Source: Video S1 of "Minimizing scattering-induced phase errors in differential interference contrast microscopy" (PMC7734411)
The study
The authors add a quarter-wave plate to a differential interference contrast (DIC) microscope with a polarization camera, so that four polarization angles are recorded at once and sample phase is calculated for every frame. They test it on beads behind a scattering layer and on living medaka fish.

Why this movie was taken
It is a live demonstration deep in tissue. It shows the heart region of a living medaka inside an egg about 1 mm across, with the image plane about 500 µm deep. There is no dye, label or genetic modification. Grey levels show phase difference, not fluorescence: the mean phase image of the whole video was subtracted from each frame to reduce clutter, so mid-grey means little difference from the average. Single panel, captured at 17 Hz, 0.38 µm per pixel originally; scale bar 50 µm. No clock is printed, and playback speed relative to real time is not stated. The paper mentions ventricle, atrium, the valve between them and blood, but none is labelled in the frames.

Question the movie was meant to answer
What movement of the heart and blood can be seen at this depth, and where?

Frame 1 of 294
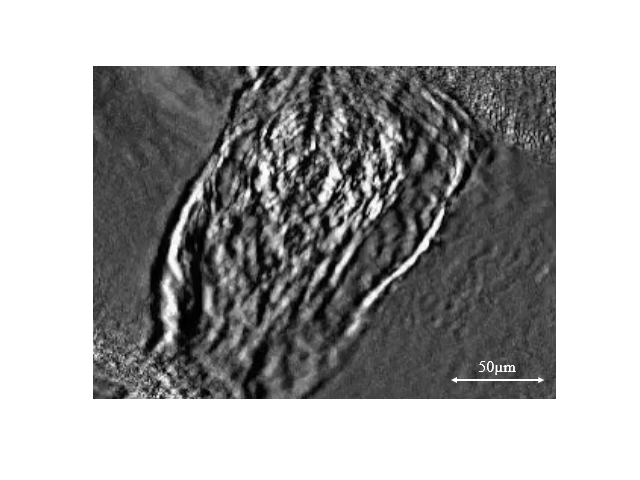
The embryonic medaka heart is a muscular tube divided into chambers. Blood collects from the veins in the thin-walled atrium, passes through the atrioventricular canal into the thicker ventricle, and leaves through the outflow tract. In fish embryos generally, each wall is a thin layer of cardiomyocytes lined by endocardium. Pacemaker cells at the venous end start an electrical wave that makes the atrium contract before the ventricle. Medaka embryos kept near 26 °C beat about 80 times per minute when circulation begins and about 116 at a later stage (PMC11346936, PMC3936829), so 17 Hz would give roughly 9–13 images per beat. The recording asks how much of this wall motion and blood flow can be followed unlabelled at 500 µm depth.

Here a heart region roughly 120 µm across narrows toward one end, bounded by continuous, sharply contrasted margins that are probably the chamber wall. The dense mottling between them, with grains several micrometres wide, probably comes from nucleated red cells in the lumen, overlaid by wall texture. Because the average image has been removed, this strong contrast means wall and contents differ from their mean position, while the flat surroundings, perhaps pericardial fluid, stay near theirs; some paired edges may be residues of the subtraction. One frame cannot show whether the chamber is filling or emptying, nor whether it is atrium or ventricle.

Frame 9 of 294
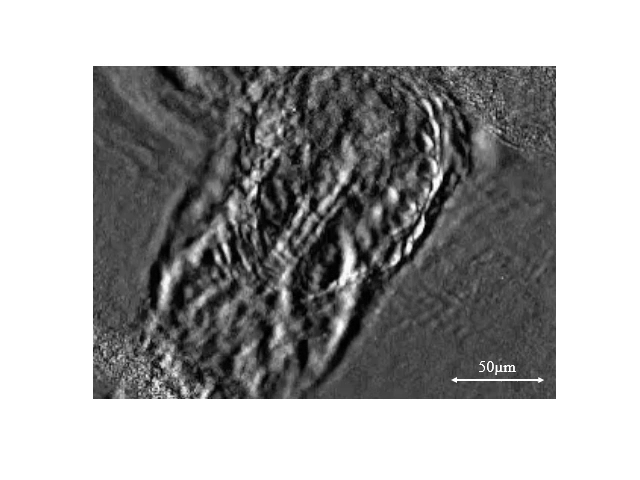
The heart has moved into another phase of its beat, and the region I treated as one chamber now looks like two compartments meeting at a waist. At first the blood-like grains ran unbroken into the narrow end and shifted together toward the broader end at roughly 0.2 mm/s. The wall then indented from both sides, and the grainy mass rounded up in the broader compartment. Last, that compartment's walls moved inward, its inner face became scalloped, and the grains thinned, leaving parallel folds running to the waist.

This order fits blood passing from the narrower compartment to the broader, the junction narrowing, then the broader one contracting and emptying. Shortening cardiomyocytes would thicken and bulge inward, crumpling the endocardium into folds. The waist is probably the atrioventricular canal, and the broader compartment perhaps the ventricle. However, once the squeeze is under way the grains change too fast to match between images, and no leaflets are distinct; blood moving out of focus could also weaken the grains. The interval holds only four steps between distinct camera images, about 0.24 s, because most images are shown more than once; that is a fraction of one beat.

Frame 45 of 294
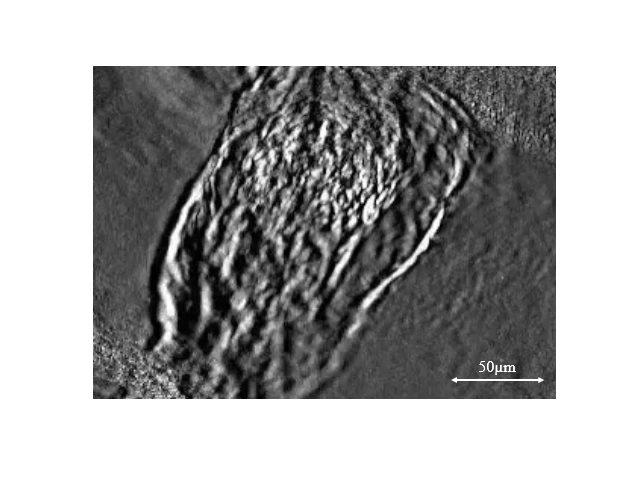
The heart finishes one ventricular contraction, relaxes and fills. The indented, scalloped wall becomes a smooth outline within about 0.3 s, and the waist opens so that texture runs continuously between the two compartments. Through the rest that follows, grains of red-cell size become sharper and more crowded in the broader compartment and drift into it from the narrower one. Their speed at the junction falls from about 0.15 to 0.05 mm/s, while the margins move far less. Blood is therefore flowing from the narrower into the broader compartment, whose flank stretches outward by roughly 15 µm as relaxed muscle yields.

On the other side, the packed grains stop at a straight inner edge, leaving a paler band roughly 20 µm wide beneath the outer margin. This band may be myocardium with cardiac jelly, or part of an overlapping chamber. The waist's near disappearance shows how wide the junction is when relaxed.

The interval is one unbroken rest of about 1.2 s without another contraction. At its end the grains speed up again in the broader compartment, perhaps as the next squeeze starts.

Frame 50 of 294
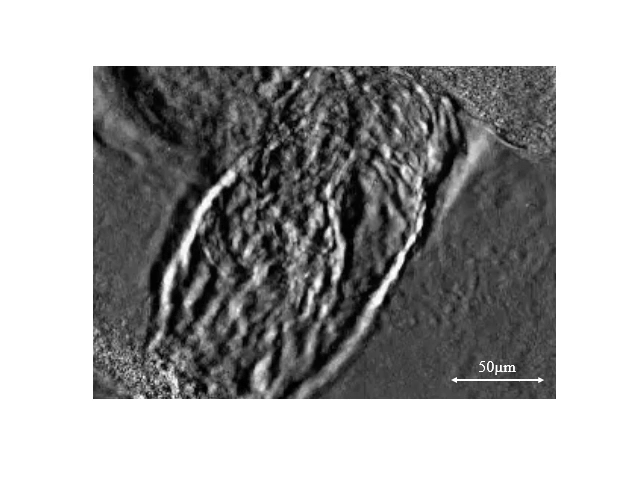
The narrower compartment contracts first, as an atrium would. Over about 0.12 s its walls drew in, its texture gave way to folds, and a waist formed, while the red-cell-like grains packed into a rounded mass in the broader compartment. The recording then misses roughly 0.3 s. The next image already shows a contracted heart: the packed grains have dispersed, the broader compartment's margins lie inward, and the narrower compartment's walls bulge smoothly outward around fresh grainy texture.

Probably the narrower chamber is the atrium, filling the ventricle and then refilling from the veins as the ventricle ejects. The waist's return restores the atrioventricular canal as its likeliest identity. The pale band flanking the rounded blood mass may be ventricular wall, jelly or overlapping tissue.

Because the ventricular contraction itself falls in the missing stretch, the delay between the two chambers and the speed of ejection cannot be read from this beat. Backflow remains possible, and no leaflets are distinct.

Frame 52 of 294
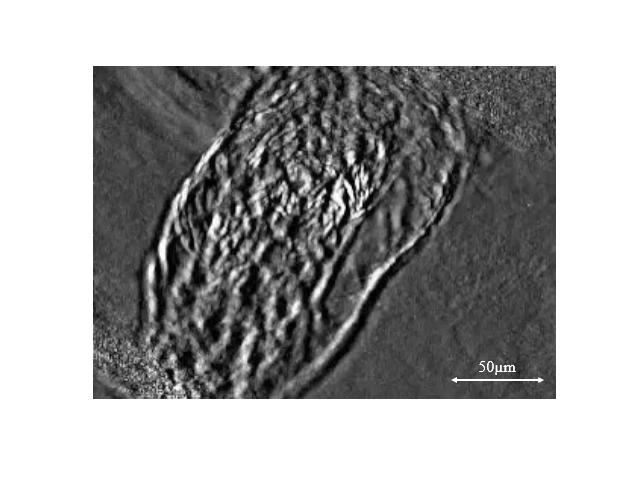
The heart is next seen relaxed and well into filling, after roughly half a second that the recording misses. The broader compartment's indented margins lie in smooth outward curves and the waist is open. Sharp red-cell-sized grains crowd its centre and pack against the inner edge of the pale band. That edge, wavy while the compartment was contracted, is now straight, as a slack lining would be when blood stretches it. The narrower compartment has not collapsed: its texture runs into the broader one, and only one flank is drawn in slightly. An open junction during rest fits the blood flow from narrower to broader compartment seen in the previous rest, though none of the filling that led here was recorded.

The likeness to the filled state a few images earlier therefore belongs to the next beat and says nothing directly about how fast the heart relaxes or how long a beat lasts.

The pale band is about 25 µm wide and almost featureless, so my reading of it as ventricular wall looks doubtful; cardiac jelly, fluid or an overlapping chamber fits better.

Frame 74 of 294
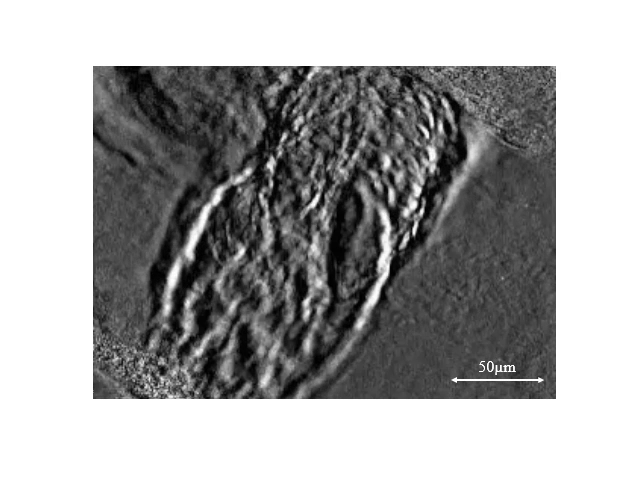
The heart finishes filling, then makes two quick contractions in sequence. For about 0.35 s both compartments stay open to each other while red-cell-like grains crowd the broader one and move into it, speeding up at the junction from about 0.05 to 0.17 mm/s. The narrower compartment then squeezes into folds and the blood rounds up beyond a tight waist. Within about 0.12 s that mass disperses as the broader compartment draws in, and the narrower one swells smoothly over the next 0.12 s. This order and flow direction support atrium, then ventricle, with a conduction delay between them. Comparable contracted states before and after this filling lie about 1.4 s apart once the missing half second is allowed for, a slow beat.

The waist also shifts about 30 µm toward the broader compartment, probably because ventricular shortening pulls the atrioventricular junction and helps stretch the atrium for refilling. A pale oval pocket with an arched edge, continuous with the atrial margin, enlarges there. It could be a valve cushion or bulging atrial wall, but no leaflet motion is resolved. The pale band's disappearance argues against a fixed layer of wall.

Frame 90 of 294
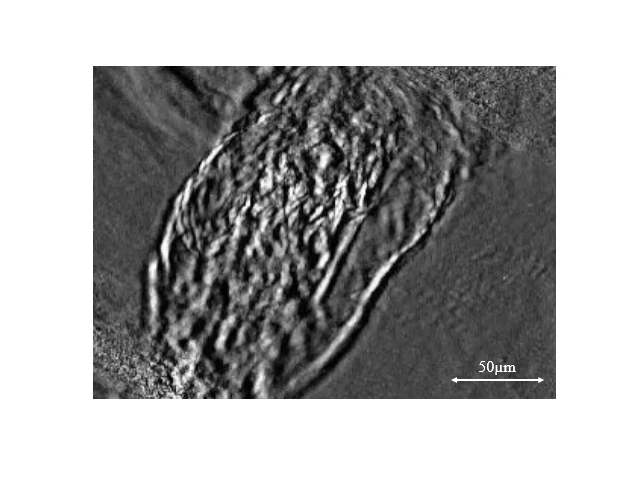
The heart relaxes quickly after the ventricular contraction, then fills. Within about 0.2 s the waist opens and the margins swing back into a smooth outline. From about 0.3 s the walls move only slowly, yet red-cell-like grains stream from the atrium through the open junction, at about 0.2 mm/s and slowing to 0.1, and drift into the ventricle at a few tens of micrometres per second. The grains there become denser and sharper as its flank stretches outward. This fits passive filling by venous pressure before the next atrial beat, and the flow direction supports my chamber labels.

The pale oval pocket disappears as the waist opens, and the pale band returns in almost the same place. They may be one compliant structure, such as an endocardial cushion or a fold of the junction, reshaped each beat. The band's straight inner edge ends abruptly, opposite a small pouch of nested curved lines on the other flank. The pair could be open valve leaflets, but both point toward the atrium, against the flow, whereas atrioventricular leaflets normally point into the ventricle. Wall folds leaving focus are therefore likelier.

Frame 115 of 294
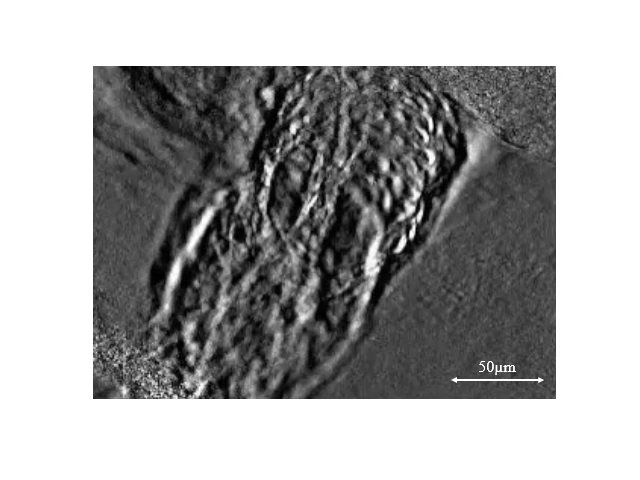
The heart finishes its rest and makes its next beat. For about 0.35 s the outline changes only slowly while red-cell-like grains gather in the ventricle, moving in from the atrium and speeding up toward the end. The atrium then squeezes: its margins move inward, a waist forms and the grains round up beyond it. Within about 0.2 s more the mass disperses and the ventricular margins draw in, and the atrium widens again. The ventricle's flank now carries rows of cell-sized bumps, probably crowded cardiomyocytes or folded lining, though some may be trapped red cells.

This contraction comes about 1.4 s after the last, the same spacing as before, so the pacemaker appears slow but steady.

During the squeeze, the ventricular margin continues as a faint line across the atrial edge. The chambers therefore probably overlap in depth, making the pale pocket more likely an overlap than a valve cushion. The fine lines converging at the waist may be canal folds; leaflets remain unresolved.

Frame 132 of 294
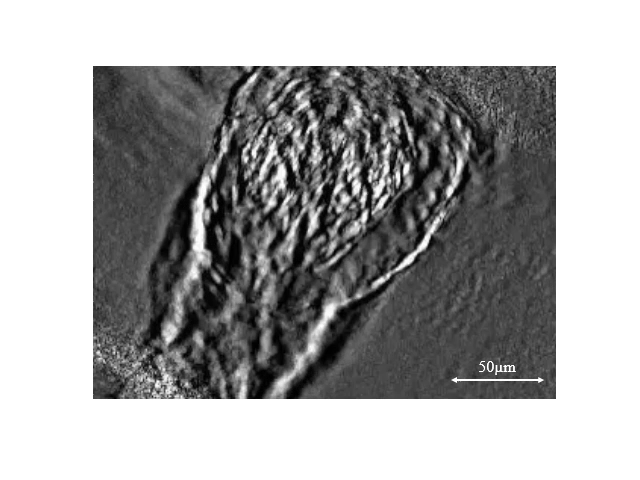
The heart relaxes and begins to fill, and is next seen in an atrial squeeze. Over about 0.25 s the ventricular flank loses its cell-sized bumps and the inner edge of the pale band reappears, lengthening and straightening. Wall motion then slows while red-cell-like grains sharpen and crowd beside that edge, consistent with passive filling. The recording then misses roughly half a second, covering the later rest and the start of the squeeze. In the next image the atrium has drawn in on both flanks, a waist is forming, and the blood has rounded up in the ventricle, its grains lying in streaks pointing back to the junction.

The straight edge bends around this mass, and its end lies almost where the waist forms. That places the band between ventricular blood and outer margin, widest near the junction. Compliant ventricular wall with jelly or cushion tissue is therefore more plausible than I allowed earlier, though overlap remains possible; a free leaflet looks less likely.

Allowing for the missing images, this squeeze follows the last by about 1.4 s, as in the previous beat.

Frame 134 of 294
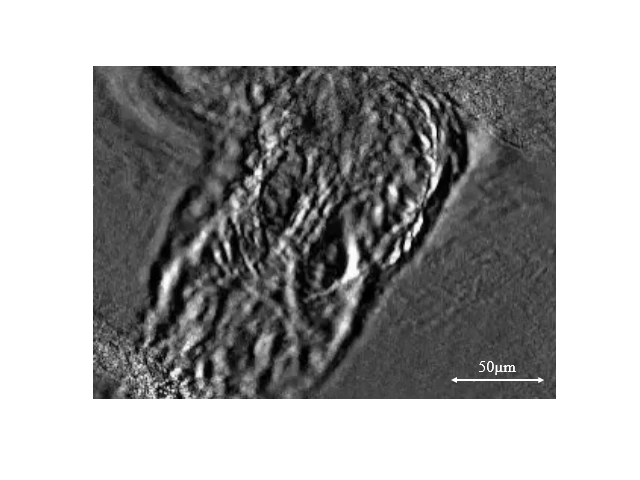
The ventricle has contracted after the atrial squeeze, and the atrium is already re-expanding; a few images between the two states, probably about 0.2 s, are missing. The packed red-cell-like grains have dispersed, and the ventricular flank has pulled in by some 20 µm, its smooth margin again broken into cell-sized bumps as the muscle shortens. Parallel folds now run through the ventricle toward the junction, while the atrial margins have moved outward around coarser texture. The order again supports atrium-then-ventricle conduction, but the delay cannot be timed here and the ejection path is not visible.

The pale band's straight inner edge is gone, and a rounded pocket 20–30 µm wide occupies the junction beside that flank. A thin strand, roughly 30 µm long, spans its atrial side from the outer margin toward midline, where fine lines from the opposite flank converge. Closed valve tissue bowing toward the atrium under ventricular pressure could look like this. In the previous beat, however, the ventricle's margin ran across the atrial edge into the same position, so ventricular base or a fold overlapping the atrium is the simpler reading.

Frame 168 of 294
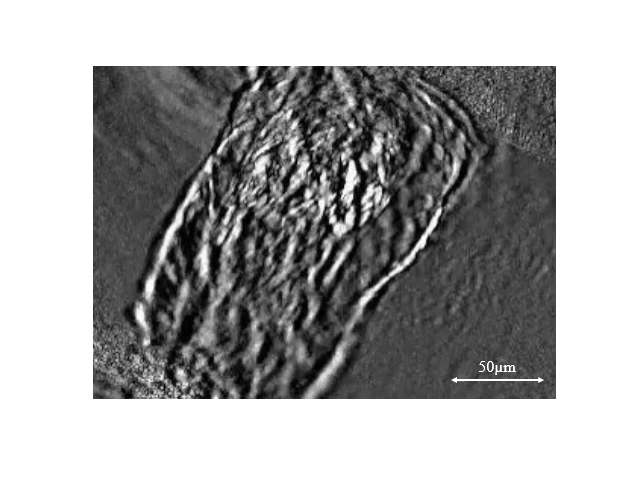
The heart relaxes after ventricular contraction, then rests and fills at its usual pace. Within about 0.25 s the waist opens and the ventricular flank begins losing its bumps. The rounded pocket lengthens into a narrow strip, and by 0.35 s the pale band lies there, supporting one compliant structure, perhaps cushion tissue or wall, reshaped each beat.

For roughly the next 0.7 s red-cell-like grains crowd the ventricle and sharpen. They flow from atrium to ventricle, fastest early (about 0.16 mm/s at the junction) and slowing to about 0.05 mm/s, while the ventricular flank away from the band stretches outward by about 15 µm, as expected from passive filling. The end of the band's inner edge bends into a hook while the outer margin hardly changes, so it may be a flexible fold or valve tissue pushed by blood.

Finally the grains speed up again, the band's edge breaks up, the ventricular wall bulges outward, and streaks run from the atrium toward the packed grains. Early atrial contraction is likely, but no waist has formed. About 1.1 s have passed since the last ventricular contraction, in keeping with a 1.4 s beat.

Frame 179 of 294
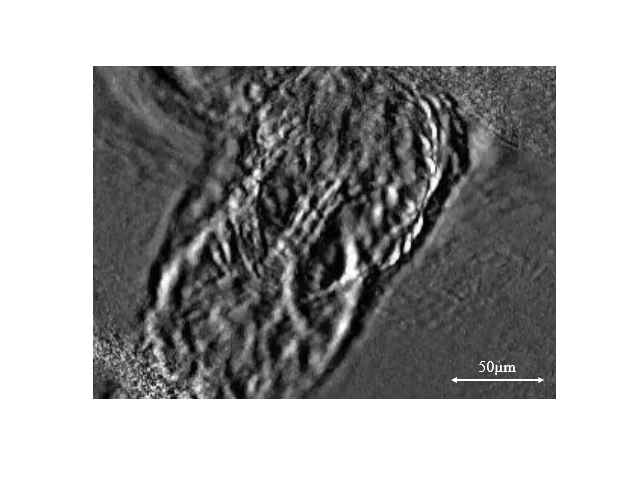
The heart completes the beat just beginning at the last frame: atrial contraction, a short delay, then ventricular contraction, all within 0.35 s. Over about 0.18 s the atrial flanks draw in and red-cell-like grains round up in the ventricle. The mass stays packed for roughly 0.06–0.12 s while the atrium starts to widen, then disperses as the ventricular margin pulls inward and becomes bumpy. That lag fits slow conduction through the junction.

As the waist forms, the ventricular outline continues as a thin line across the bright atrial margin toward midline, meeting fine strands from the other flank in a V. Because the two margins cross, the chambers probably overlap in depth. The strand at frame 134 is therefore probably the ventricle's base, with the pocket lying in the overlap; the convergence point probably marks the canal.

This ventricular contraction follows the last by about 1.5 s, close to the 1.4 s of the other beats, so the rhythm is regular within the camera's resolution.

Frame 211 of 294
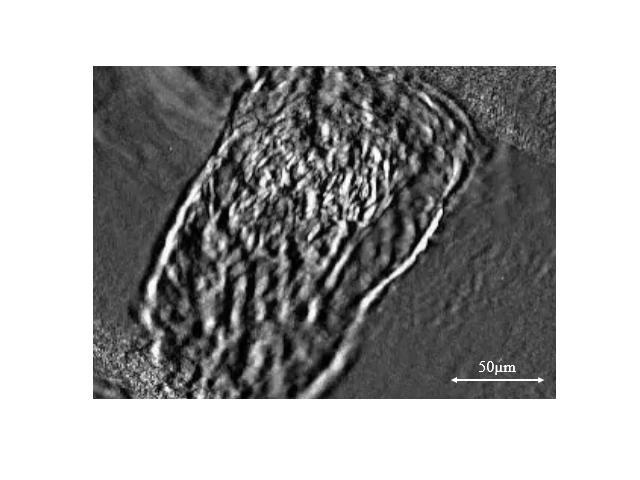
The heart relaxes after the ventricular contraction, fills through its rest, and is now probably starting its next atrial squeeze. Within about 0.25 s the waist opens and the flank smooths. By 0.35–0.45 s the pale band and the nested curved lines on the opposite flank have both formed. For roughly another half second grains flow from atrium to ventricle, slowing from about 0.2 to 0.05 mm/s at the junction, and crowd and sharpen in the ventricle while its flank stretches slowly outward, as in passive filling.

In the last 0.15 s or so the grains speed up and spread over a wider area, the ventricle's margins bulge, and aligned streaks run from the atrium toward it. The band's hooked end and the nested lines fade together, so both may be slack junction tissue, folds or cushions, that straightens as blood is pushed through; loss of focus could also explain this.

Onset comes about 1 s after the last ventricular contraction, as in the previous beat.

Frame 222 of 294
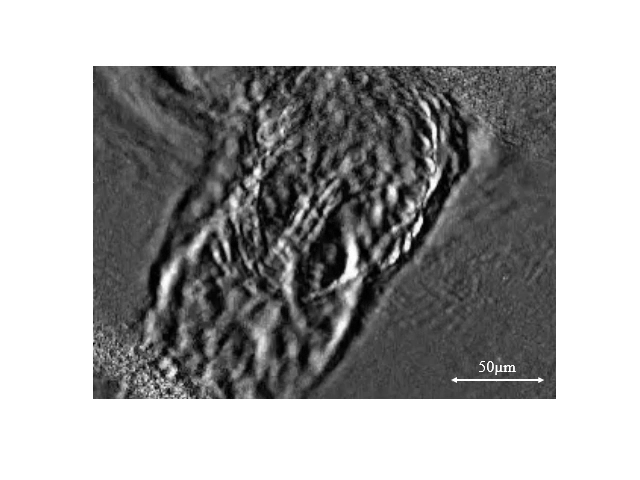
The heart completes the atrial squeeze that was beginning, followed by ventricular contraction. Over about 0.18 s the atrial flanks draw in, the indentation moves toward the ventricle, and the wall puckers into folds radiating from the junction. Beyond them, red-cell-like grains round into a mass ringed by concentric streaks, as though blood were packing against stretched ventricular wall. The atrium is already widening as that mass disperses, over the next 0.12 s or so. The ventricular flank then narrows and becomes bumpy, fitting delayed conduction followed by rapid ejection, although the outlet is not visible.

Fine parallel lines remain bundled at the convergence, which shifts some 25 µm toward the ventricle; they are probably folded canal lining, possibly including valve tissue. The atrial margin continues across the ventricle's basal outline and becomes the pocket's bright arch, strengthening the overlap interpretation.

This contraction follows the last by about 1.4 s, with no images missing between them, so successive beats are evenly spaced.

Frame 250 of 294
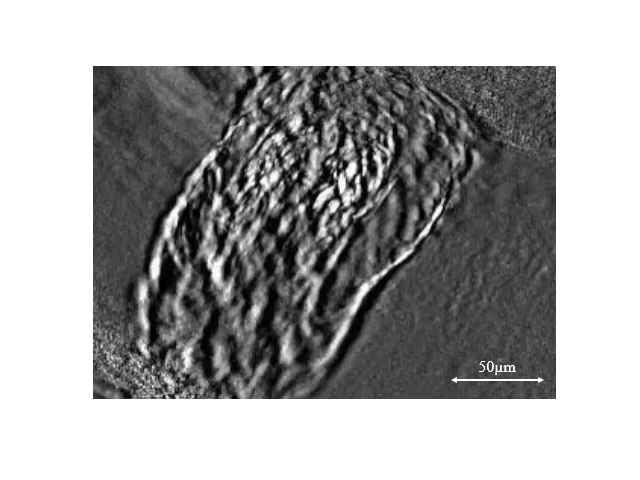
The heart relaxes, rests while the ventricle fills, and is probably starting another atrial squeeze. In the first 0.2–0.3 s the atrial flank bulges into one smooth curve whose notch slides past the old waist toward the ventricle, before many red-cell-like grains reappear there. The atrium therefore seems to swell first, helped perhaps by the junction's earlier pull toward the ventricle, and the ventricle fills afterward. Between about 0.4 and 0.8 s grains crowd and sharpen there, flowing in from the atrium at a speed that falls from about 0.2 to 0.06 mm/s at the junction, while the ventricular flank away from the band moves slowly outward.

Because the atrial margin runs unbroken alongside the ventricular blood, part of what I called ventricular wall during rest may be atrium overlapping it, with the pale band lying in that overlap.

In the last 0.1 s the grains form arcs, flow through the junction speeds up more than twofold, aligned streaks approach from the atrium, the band's inner edge frays and the flank beside it dips inward. No full waist exists yet. This onset comes about 0.9 s after the last ventricular contraction, much as in the previous beats.

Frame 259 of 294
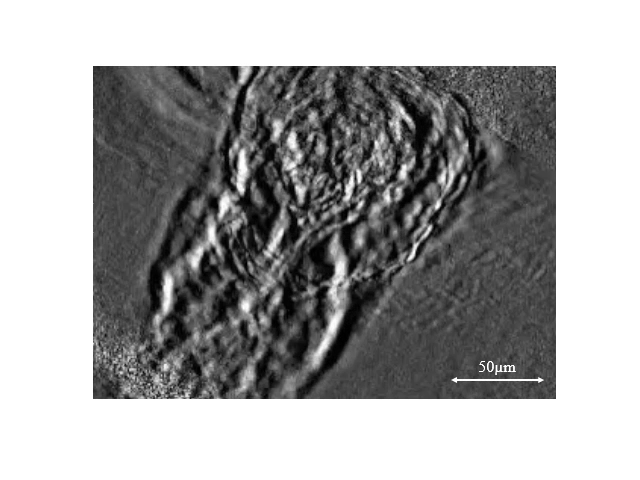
The heart completes an atrial squeeze, and ventricular contraction is now beginning. Over the first 0.2 s the ventricle swells and red-cell-like grains move into it at about 0.1 mm/s, aligning along its long axis, while the atrial flank opposite the pale band moves inward. By about 0.24 s both atrial flanks are drawn in, and blood has rounded into a mass with concentric streaks beyond a waist. The flank dip at frame 250 had straightened by then, so it was not the waist starting to form.

In the last 0.06 s the grains become finer and weaker, the ventricular margins draw in with bumps, and the atrium begins to widen, as expected if ventricular muscle is shortening. Fine curved lines sweep from the convergence beneath the blood mass, probably folded canal lining or ventricular base; closing valve tissue is possible but no leaflet edge is resolved. The ventricle's outline again crosses the atrial margin, supporting overlap.

This contraction follows the last by about 1.3–1.4 s, so the rhythm remains steady.

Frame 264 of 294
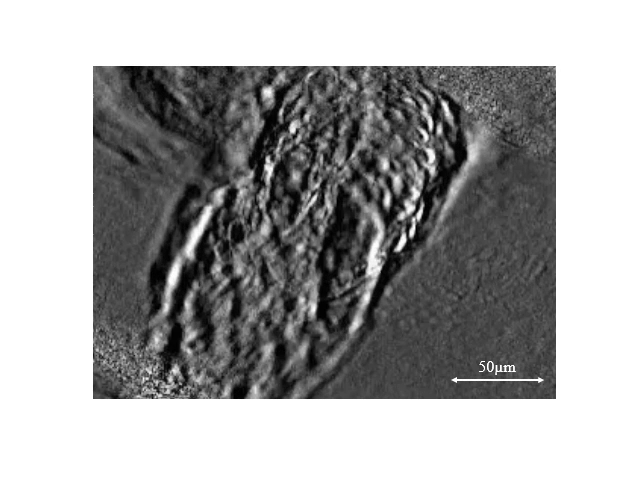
The ventricle shortens strongly while the atrium refills, all within about 0.2 s. The red-cell-like grains lose their rounded packing in the first 0.06 s. Both ventricular flanks then draw in by 10–20 µm, and the one beside the pocket breaks into separate cell-sized bumps as the muscle shortens. The atrial folds radiating from the junction persist until nearly the end, then give way within about 60 ms to fine, blood-like grains between smoothly bulging walls. The atrium thus seems to unfold as it fills, probably from the veins, though backflow cannot be excluded because the grains change too fast to match.

The bundled canal folds shift about 30 µm toward the ventricle, supporting the idea that ventricular shortening pulls the junction and stretches the atrium. The pocket's bright arch bulges roughly 20 µm past the thin strand, which hardly moves. They are therefore probably separate layers, atrial wall overlapping the ventricular base, which makes a closed leaflet less likely still. The faint outline left outside the opposite flank marks where the wall lies at rest and comes from the subtracted average, so it is not neighbouring tissue being drawn in.

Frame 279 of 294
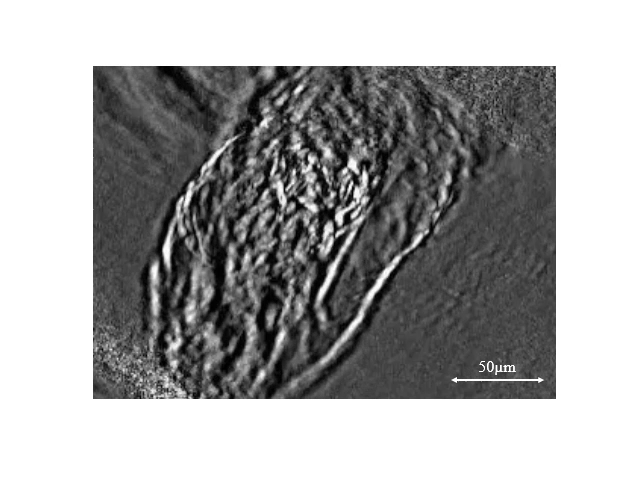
The heart finishes its contraction, relaxes and enters the filling part of its rest. The ventricle stays shortened for about 0.1 s more, its flank still narrow and bumpy. By 0.2–0.25 s the waist has opened, the atrial margin sweeps smoothly past it, and the ventricular bumps are fading.

Blood follows the wall. Red-cell-like grains first line up beside the pale band, then from about 0.35 s form a denser, sharper patch farther into the ventricle while the outline changes only slowly. The grain pattern shifts from the atrium toward the ventricle at about 0.2 mm/s in the atrium and junction and a few tens of micrometres per second in the ventricle. That shows filling from the junction inward, though single cells are not followed.

The pocket lengthens into the pale band as the nested lines appear opposite, so one relaxation probably reshapes both sides of the junction. The thin strand disappears while the flank is still bumpy. A closed leaflet could open that early if ventricular pressure fell before the wall lengthened, but a fold or ventricular base leaving focus remains simpler.

